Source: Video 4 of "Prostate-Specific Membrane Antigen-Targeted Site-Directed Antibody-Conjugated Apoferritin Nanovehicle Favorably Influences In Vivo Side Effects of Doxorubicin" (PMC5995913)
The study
The authors pack the anticancer drug doxorubicin (DOX) into horse spleen apoferritin, a hollow protein cage (APODOX), and attach antibodies against prostate-specific membrane antigen (PSMA) to its surface (APODOX-anti-PSMA). They test how it enters prostate cancer cells and what it does in mice.

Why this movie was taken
It is one of two competition tests of the uptake route. Cultured human LNCaP prostate cancer cells were pretreated with antibodies against transferrin receptor 1 (TfR), a known receptor for apoferritin; the methods give 10 µg/mL for 30 min at 37 °C, then medium with 34 µM drug. Grey is quantitative phase imaging by holographic microscopy (brighter means more dry mass per area). Red is not labelled in the frames but is presumably the drug's own fluorescence. Single panel; the printed clock runs from 00:00 to 23:52 (h:min), about 4 min per frame. Scale bar 50 µm.

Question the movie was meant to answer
With anti-TfR antibodies present, does drug fluorescence in the cells change over about a day, and does the cells' appearance change?

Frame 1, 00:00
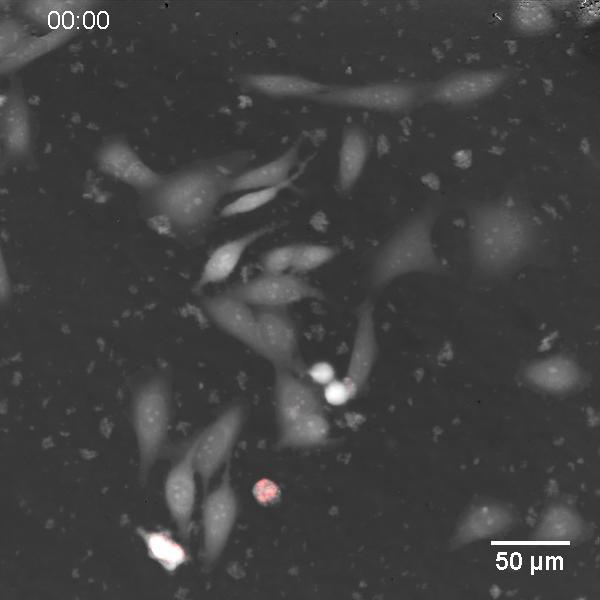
These are LNCaP prostate cancer cells, and the question is whether blocking one entry door keeps doxorubicin out. In other work, apoferritin enters by transferrin receptor 1 endocytosis and reaches acidic lysosomes, where its pores widen and release cargo [PMC9075514]. Freed doxorubicin intercalates into DNA and traps topoisomerase II [PMC3445590]. Anti-TfR antibodies should hinder that route, but these cages also carry anti-PSMA, and LNCaP cells internalize PSMA through clathrin-coated pits [PMC3686812]. Horse spleen ferritin is also about 92% L subunits, for which Scara5 is a reported receptor in mouse [PMC5676598], so TfR may not be its main door. Leaked free drug could also diffuse in.

At the start most cells look healthy: they adhere as spindles or broad, flat sheets, some with long tapering processes, and their nuclei contain small dense spots that are probably nucleoli. Two touching, compact round cells concentrate their dry mass and are perhaps daughters of a recent division, though detachment or early death would look similar. Almost none of the spread cells show presumed drug fluorescence, so detectable uptake has barely begun; packed or DNA-bound doxorubicin can also be dim. The clear signal sits in a granular round body and a shrunken, very dense cell, both probably dead or dying, where leaky membranes could admit drug without any receptor.

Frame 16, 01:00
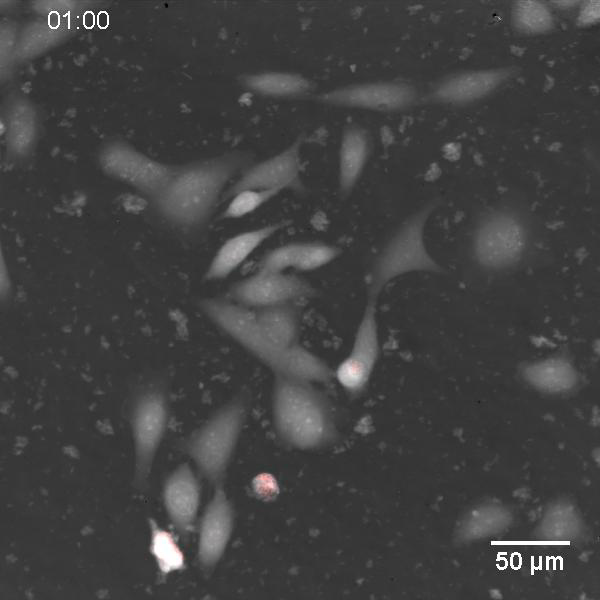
One of the two compact round cells re-attaches and spreads, which fits a daughter cell leaving mitosis: its concentrated dry mass thins out within about half an hour as it flattens beside its neighbour. That argues against early death for this cell. Its partner stays round and dense against the tip of the spindle cell, losing only some density by the end of the hour.

The presumed drug signal now within that round partner is ambiguous. A small fluorescent fragment already lay beside it at the start, and the two came together as the cell shifted, so the cell probably overlies or has engulfed it; fresh uptake is less likely.

Elsewhere, a slender cell pulls in its long process and a broad, flat cell draws in its thin margins, perhaps ordinary motility or early rounding. The spread cells still show no clear drug fluorescence, but one hour cannot distinguish blocked TfR uptake from slow entry or dim packed drug.

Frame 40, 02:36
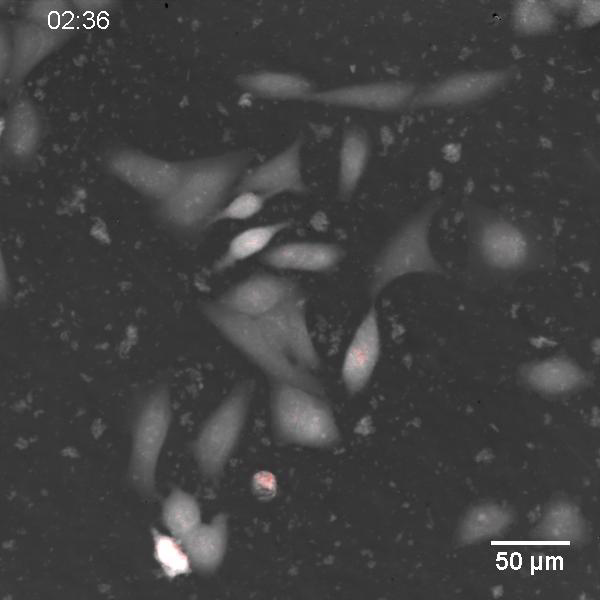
The second compact round cell is also re-spreading, which argues against it dying and strengthens the mitotic-pair reading: two equal, touching spheres both flatten within about an hour and a half, as daughters leaving mitosis would. Within about half an hour its dense mass flows out over the adjoining tapered cell, which was already separate at the start, and by 02:36 the two share one smooth spindle outline. I can no longer see the border between them, so they probably overlap closely. The presumed drug signal stays as a compact patch near the middle, consistent with carried or engulfed material more than with drug newly entering from all sides.

A few central, well-spread cells now show very faint fluorescent speckle, perhaps the first drug in endosomes or nuclei, but it is close to the noise. If it grows, TfR blockade has slowed entry at most.

The cells otherwise remain motile: near the shrunken dead cell, one breaks contact with its neighbour above and shortens against another. No spread cell visibly dies, so toxicity is not yet apparent.

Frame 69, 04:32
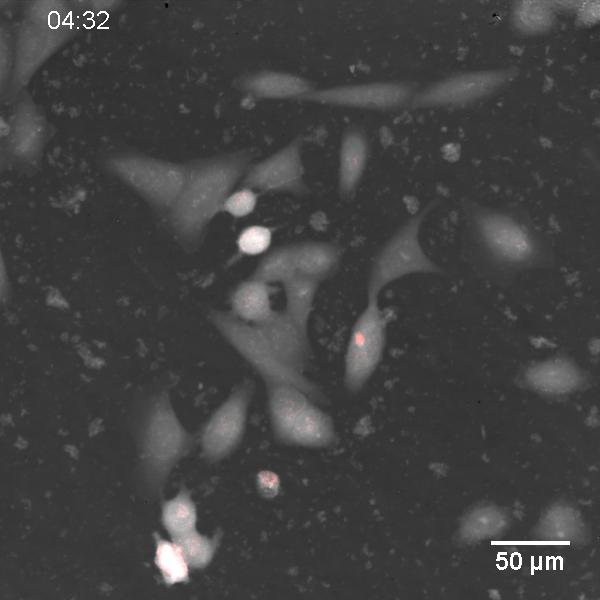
Two small neighbouring spindle cells give up their grip and round into compact spheres. The lower one shortens gradually, is nearly round by about 03:50, and ends as the denser of the two, with thin retraction fibres still attached. Rounding gathers the same dry mass over a smaller footprint, so the higher density need not mean growth. Mitotic entry would explain this, but so would early drug- or stress-induced detachment; division or blebbing would settle it. The cells beside the dead one also contract, while another spindle flattens and touches its neighbour, so the response is not uniform.

In the tapered cell, the presumed drug patch condenses from diffuse speckle into a small bright spot, as engulfed material packed into a lysosome might; a whole-nucleus signal would look broader.

Faint speckle now appears in several more living cells, though it remains near the noise. This modestly supports slow drug entry despite anti-TfR, by residual TfR, PSMA or free-drug diffusion, which this movie alone cannot separate.

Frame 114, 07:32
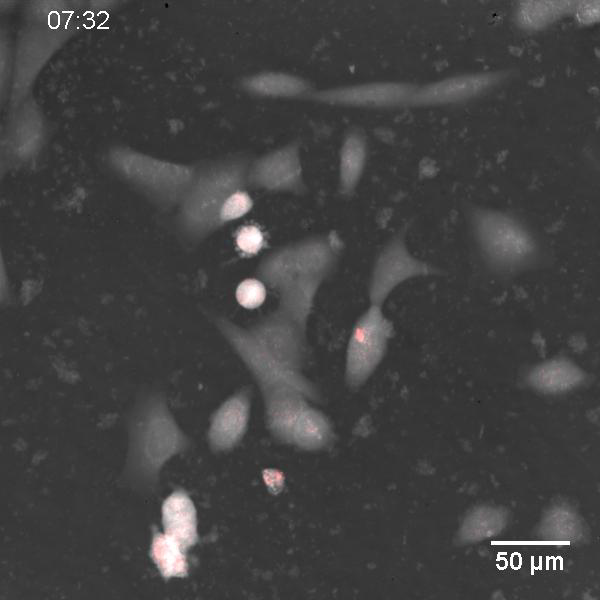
The rounded cells now look more like stressed or dying cells than dividing ones. The denser of the earlier pair stays spherical for over three hours without splitting, longer than an ordinary mitosis. Late in the interval, between about 07:04 and 07:32, its smooth rim abruptly breaks into a fringe of small blebs, suggesting early apoptosis, although a drug-arrested mitosis that then fails is possible. A third cell pulls off its flat neighbours and becomes a smooth, dense sphere by about 05:32; it has neither divided nor blebbed. The upper cell of the pair becomes ovoid against a flat cell.

Beside the dead cell, its neighbours retract and pack into a dense clump, while the dead cell itself loses density, perhaps by leaking protein. A nearby spindle breaks its thin contact and shortens.

Presumed drug signal tints the compact cells and remains faint speckle in spread ones. Compaction alone could concentrate it, so toxicity despite anti-TfR is plausible, but not shown to be drug-driven.

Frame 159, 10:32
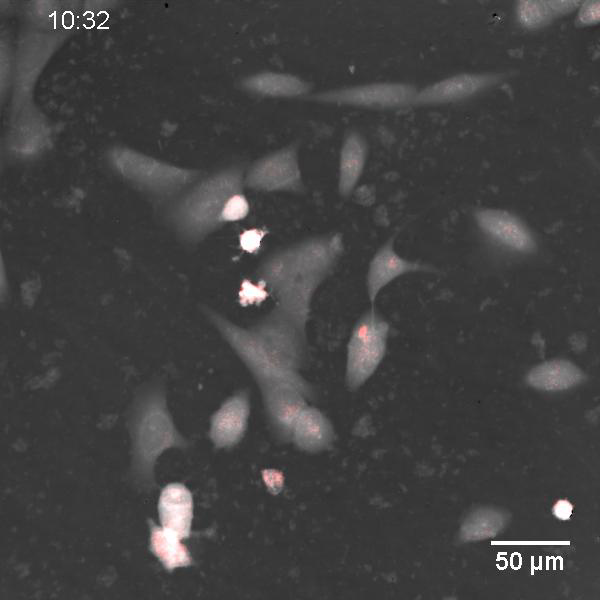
Apoptosis is now the best reading for the rounded cells, and it runs slow, then fast. The fringed cell shrinks into a small, very dense body by 08:00, while the third sphere stays smooth until at least 08:32 and by 08:48 has burst into coarse lobes. In apoptosis, actomyosin contraction drives such blebbing and water loss concentrates dry mass. Neither cell divides or re-spreads, though mitotic arrest beforehand remains possible. Another cell, still attached at 09:48, is round by 10:00 and tighter and denser soon after, so the collapse itself can take under a quarter of an hour. The ovoid cell against its flat neighbour also compacts.

Presumed drug signal now strengthens in cells that remain attached and have not compacted, so compaction alone cannot explain it. In the two touching cells below the central flat ones it gathers in patches, probably perinuclear endosomes or lysosomes, although nuclear drug cannot be excluded. Anti-TfR therefore does not abolish accumulation; without a control, partial blockade remains possible.

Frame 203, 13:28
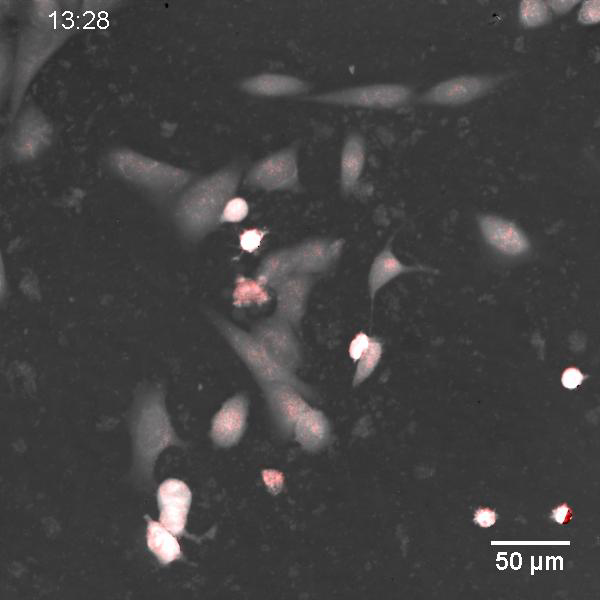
Apoptosis now takes cells straight from the attached state: three collapse at different times, each within about half an hour. The isolated cell beside the one that collapsed at 10:00 becomes a small, fringed, dense body by 11:00. The tapered "cell" splits between 11:32 and 11:48 into a very dense body beside a thinner, still-attached spindle, so it was two overlapping cells. The isolated spindle further out holds its shape until 12:28 and is a tight sphere by 13:00. This staggering suggests each cell crosses its own commitment threshold.

The coarsely lobed corpse swells from about 11:20: its peak density falls by about a third by 13:28 while its area grows, so its summed dry mass drops by no more than about a tenth. Water entering through a failing membrane, as in secondary necrosis, would do this before much protein leaks out. Presumed drug signal builds in its granular remnant, perhaps bound to DNA.

Speckle more than doubles in surviving cells, from a very low level, again arguing against complete blockade by anti-TfR. The sharp signal wedge in the body that collapsed at 10:00 owes its shape to a phase-reconstruction error, which probably exposes real drug signal that the dense image otherwise hides.

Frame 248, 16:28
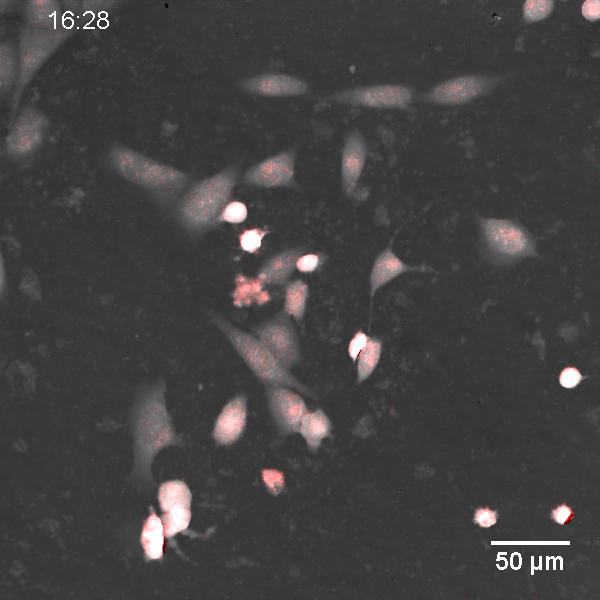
Cell death now reaches the central flat group, which had stayed spread until now. The cell at its upper end keeps its shape through 14:56, then by 15:28 has collapsed into a small, very dense body, the same slow-then-fast pattern as earlier. Its lower neighbour narrows gradually and by 16:28 has pulled into a short, denser cell that may be next. Lost adhesion between the two could contribute, but independent drug damage explains it equally well.

The outer of the two touching cells below turns knobbly from about 14:28 yet does not condense, so it looks stressed rather than dead. In the dense lower clump, the two neighbours that earlier packed onto the dead cell pinch apart into two lobes, so this is not a division; the dead cell's apparent narrowing is mostly a phase error along its edge.

Presumed drug signal nearly doubles in the compact oval cell while its outline shrinks by only about 15%, and faint speckle gathers just beside the nucleus of the large flat cell, as in endosomes or lysosomes. Accumulation thus continues despite anti-TfR. Survival still varies: the isolated broad cell on the far side spreads its margins slightly despite its drug signal.

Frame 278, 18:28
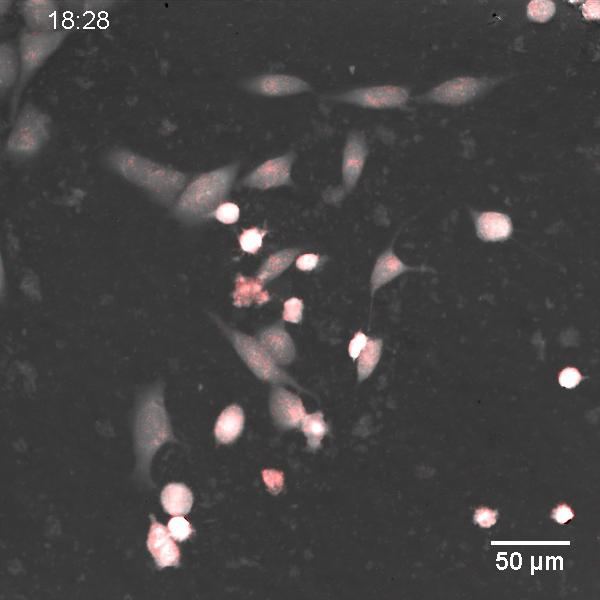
Drug signal and death are not locked together in time: the isolated broad cell, which was spreading despite its drug signal, only now collapses. It stays flat until about 17:28, then withdraws its margins and is compact and dense by 18:08. It neither blebs nor divides, so early apoptosis is likely but not proven.

In the lower clump, the two packed neighbours separate into two spheres by 17:28. The lower one condensed sharply by 16:48 while its partner stayed less dense, so these two cells die out of step. The dead cell they had settled on becomes lumpier and seems to lose density, perhaps through leakage, though phase error made its earlier value unreliable.

The narrowed central cell becomes a small, dense block by 16:48, and the knobbly cell slowly draws its mass into a dense core, so it is now probably dying too.

Speckle in the attached survivors rises by only about a tenth, more slowly than before; the upper row of spindles barely changes shape. Uptake may be slowing, though so short a lull could be brightness variation, and death continues despite anti-TfR.

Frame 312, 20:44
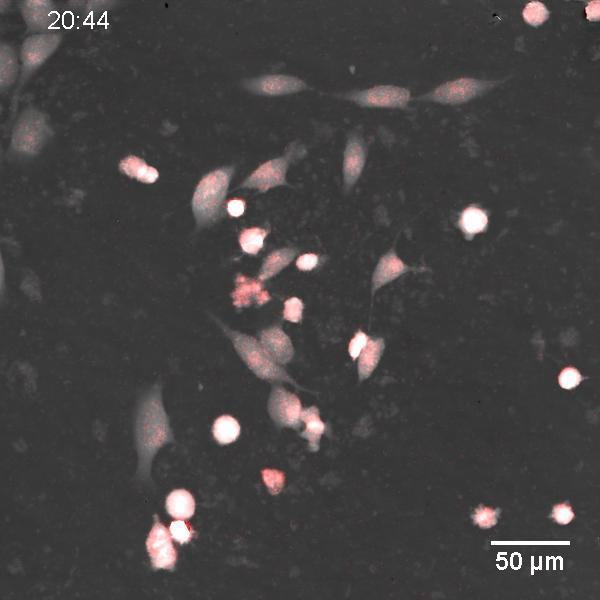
Apoptosis now takes the long, flat body of the upper central group in two steps. Mass gathers at the end touching its neighbour by 19:36 and forms a dense, sharply bounded knob by 20:00; the trailing part stays flat longer, then condenses separately, leaving a compact two-lobed body by 20:44. Two closely overlapped cells dying in turn would do this at least as well as one contraction sweeping along a single cell, and no clear second nucleus settles it. The neighbour narrows and thickens after contact is lost, either from release of tension or its own early damage.

The isolated broad cell becomes a very dense sphere with small blebs, strengthening the apoptotic reading. The compact oval cell, after hours of gradual shrinkage, rounds by 19:36. One older central corpse loses density, probably through leakage.

Speckle rises by about half in attached survivors, including the upper spindles, which still hold their shape, so drug accumulation clearly continues despite anti-TfR and the earlier lull was temporary.

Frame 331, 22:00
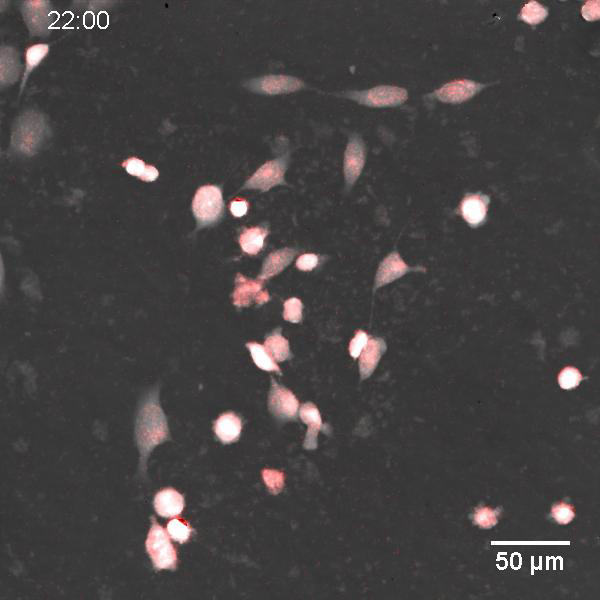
Apoptosis now takes the spindle of the overlapping central pair, as abruptly as the fastest earlier collapses: it is still fully spread with long tapered ends at 20:56 and a dense, lens-shaped body by 21:08. Cortical contraction and water loss probably combine here. Its partner keeps its lower density but gradually shrinks and turns ragged, confirming two separate cells on separate timetables. The spindle's faint speckle had risen before collapse, so drug-driven death is plausible but not proven.

At the far upper edge of the field, a spread cell condenses after 21:36, leaving a thin tail, while adjacent cells stay flat. The neighbour that lost contact earlier rounds steadily from about 21:20, which favours its own damage over simple release of tension. The two-lobed body condenses further, and the sphere near the large flat cell grows a fringe of small blebs.

The upper spindles still hold on while their speckle rises by another third or more, though one has begun to shorten. Accumulation is therefore not slowing, and sensitivity or effective dose varies between cells despite anti-TfR.

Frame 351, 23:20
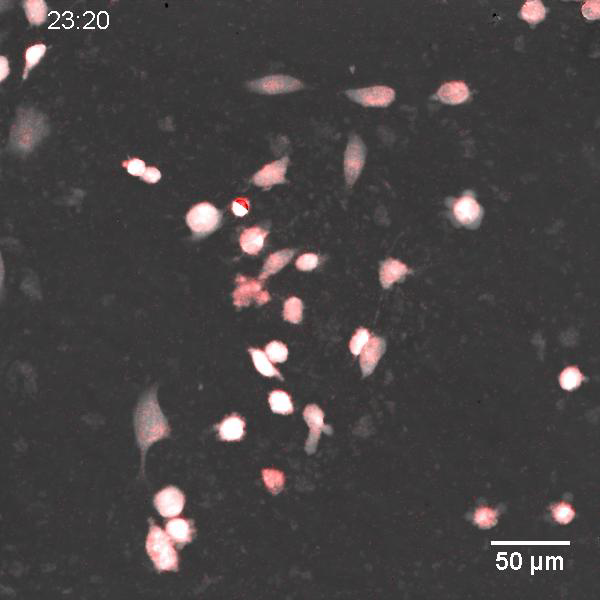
Apoptosis now takes the inner of the two touching central cells: it narrows slightly by 22:12, then becomes a fringed, dense body by 22:28. Its knobbly neighbour stays thinner and even loses density, so damage there may be ending in leakage, not the condensation I expected. The ragged partner of the recently collapsed spindle becomes a smooth, dense sphere by about 22:56, and at the far upper edge two flat neighbours condense abruptly, one after the other, between 23:08 and 23:20.

The isolated sphere pushes out large, pale lobes whose positions shift between 22:12 and 22:40. This suggests active actomyosin pressure forcing cytoplasm through weak cortex, as in apoptotic blebbing, although late swelling of a failing membrane could contribute.

The upper spindles no longer all hold their shape: two gradually withdraw processes, as does the triangular cell farther down. Compaction explains only part of their stronger drug signal, because the signal summed over each cell also rises, and it rises by about a quarter in the large flat cell, which barely thickens. Sensitivity thus probably differs more in timing than in kind, and anti-TfR still has not prevented death.

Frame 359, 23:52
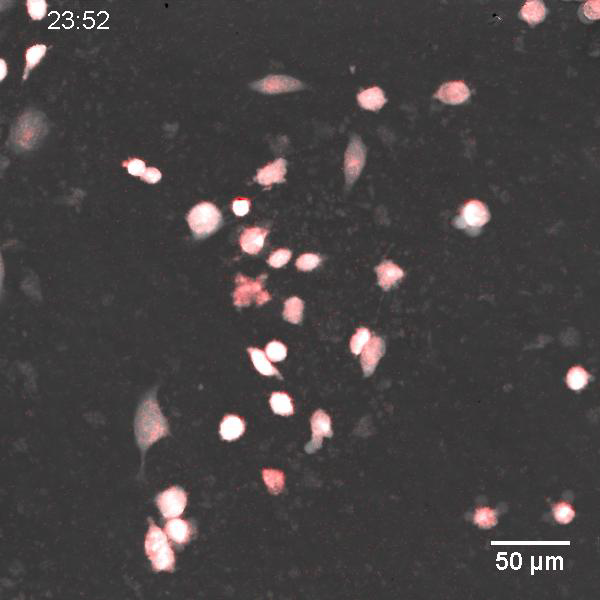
Apoptotic-like collapse continues to the end of the recording. A slender cell in the central clump, still tapered at 23:24, shortens steadily and is a dense oval by 23:40, probably as its adhesions fail and its cortex contracts. The middle upper spindle draws in its remaining tail more gradually and is compact by 23:52. In the lobed sphere, the pale lobes shift to one side, enlarge, then partly shrink, which favours active blebbing over simple terminal swelling.

A forked cell below the central group retracts its stalk as mass gathers in its head, so it can still contract. A sharp signal wedge in the small dense body next to the late-rounded sphere largely vanishes by 23:32; its abrupt change points to a phase error in the dry-mass image, which probably uncovers drug signal instead of creating it.

A few cells remain spread, now with the strongest speckle of the recording for cells in that state. Over the day, drug signal rose and most cells collapsed despite anti-TfR. This argues against complete blockade, but without a matched unblocked control, partial inhibition and the entry route remain unresolved.

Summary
In other work, apoferritin enters cells through TfR1-mediated endocytosis and releases cargo in acidic lysosomes [PMC9075514]; freed doxorubicin then damages DNA. The LNCaP cells, pretreated with anti-TfR and given APODOX-anti-PSMA, begin mostly spread and with almost no presumed drug signal (00:00). Faint speckle appears in living cells from about 02:36 to 04:32 and strengthens by 10:32 to 13:28, including in cells that have not compacted. It pauses briefly between 16:28 and 18:28, then rises faster to the end, with roughly a doubling or more in attached survivors between 18:28 and 23:20. In the large flat cell it gathers beside the nucleus, as expected of endosomes or lysosomes.

Two compact cells re-spread early on, probably daughters of a division just before the recording; I saw no division during it. Small cells round by 04:32, and blebbing begins around 07:32. Collapse then spreads one cell at a time: three attached cells by 13:28, the central group from about 15:28, and several of the upper spindles and remaining central cells after 21:00. Cells typically hold their shape for hours, then condense within about ten to thirty minutes, probably as adhesions fail, cortical actomyosin contracts and water is lost. This looks like apoptosis, but no caspase or membrane marker confirms it. Some corpses later swell and thin out, probably as their membranes fail. By 23:52 only a few cells remain spread.

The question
Yes to both changes: drug signal rises and most cells collapse despite anti-TfR. The best uptake evidence comes from cells still spread at 20:44 and 23:20, such as the large flat cell and the least compacted upper spindle, compared with 00:00 and 04:32, because compaction cannot readily explain their signal. Signal in dense bodies at 23:52 is weaker evidence, since shrinkage and leaky membranes could raise it and the saturated dry-mass image hides part of it. The change in appearance is clear between 00:00 and 23:52.

The movie answers only partly what this means. It argues against complete blockade. The companion recording without blocking antibody also ends with most cells collapsed and shows no brighter signal, but its display scaling and cell density differ, so partial inhibition cannot be measured. Without antibody-only and drug-free controls, the movie also cannot separate PSMA, residual TfR, another ferritin receptor and free-drug entry, or prove that the drug caused the deaths. Horse spleen ferritin is mostly L subunits, and its dependence on TfR1 is disputed, at least in mouse [PMC5676598], so failure of this block would not be surprising.

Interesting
1. Cells die many hours apart, although each collapse is quick. This could mean each cell crosses a death threshold set by its drug load, cell-cycle stage or apoptotic protein levels. The timing is clear; the cause is not. Tracking drug signal per cell with caspase and cell-cycle reporters would test it.

2. Drug signal keeps building in a corpse that is thinning: in the coarsely lobed one it rises by more than three quarters from 13:28 to 23:52 while dry mass falls by about a fifth, and late pale lobes on other dying cells carry little signal. Drug may go on binding exposed DNA while protein leaks or cytoplasm is extruded. I am moderately confident; a DNA stain, a membrane-permeability dye and confocal imaging would test it.

3. Flocculent material lies between the cells at 00:00; by 13:28 its brightest clumps have fallen by about two thirds, but a fainter haze persists to the end. The companion recording with free doxorubicin has far less of it, while all those with apoferritin have plenty, so it is probably carrier aggregate, dispersing or being taken up, which would alter the effective dose. I am moderately confident of that identity. Labelled apoferritin, with and without cells, would test it.

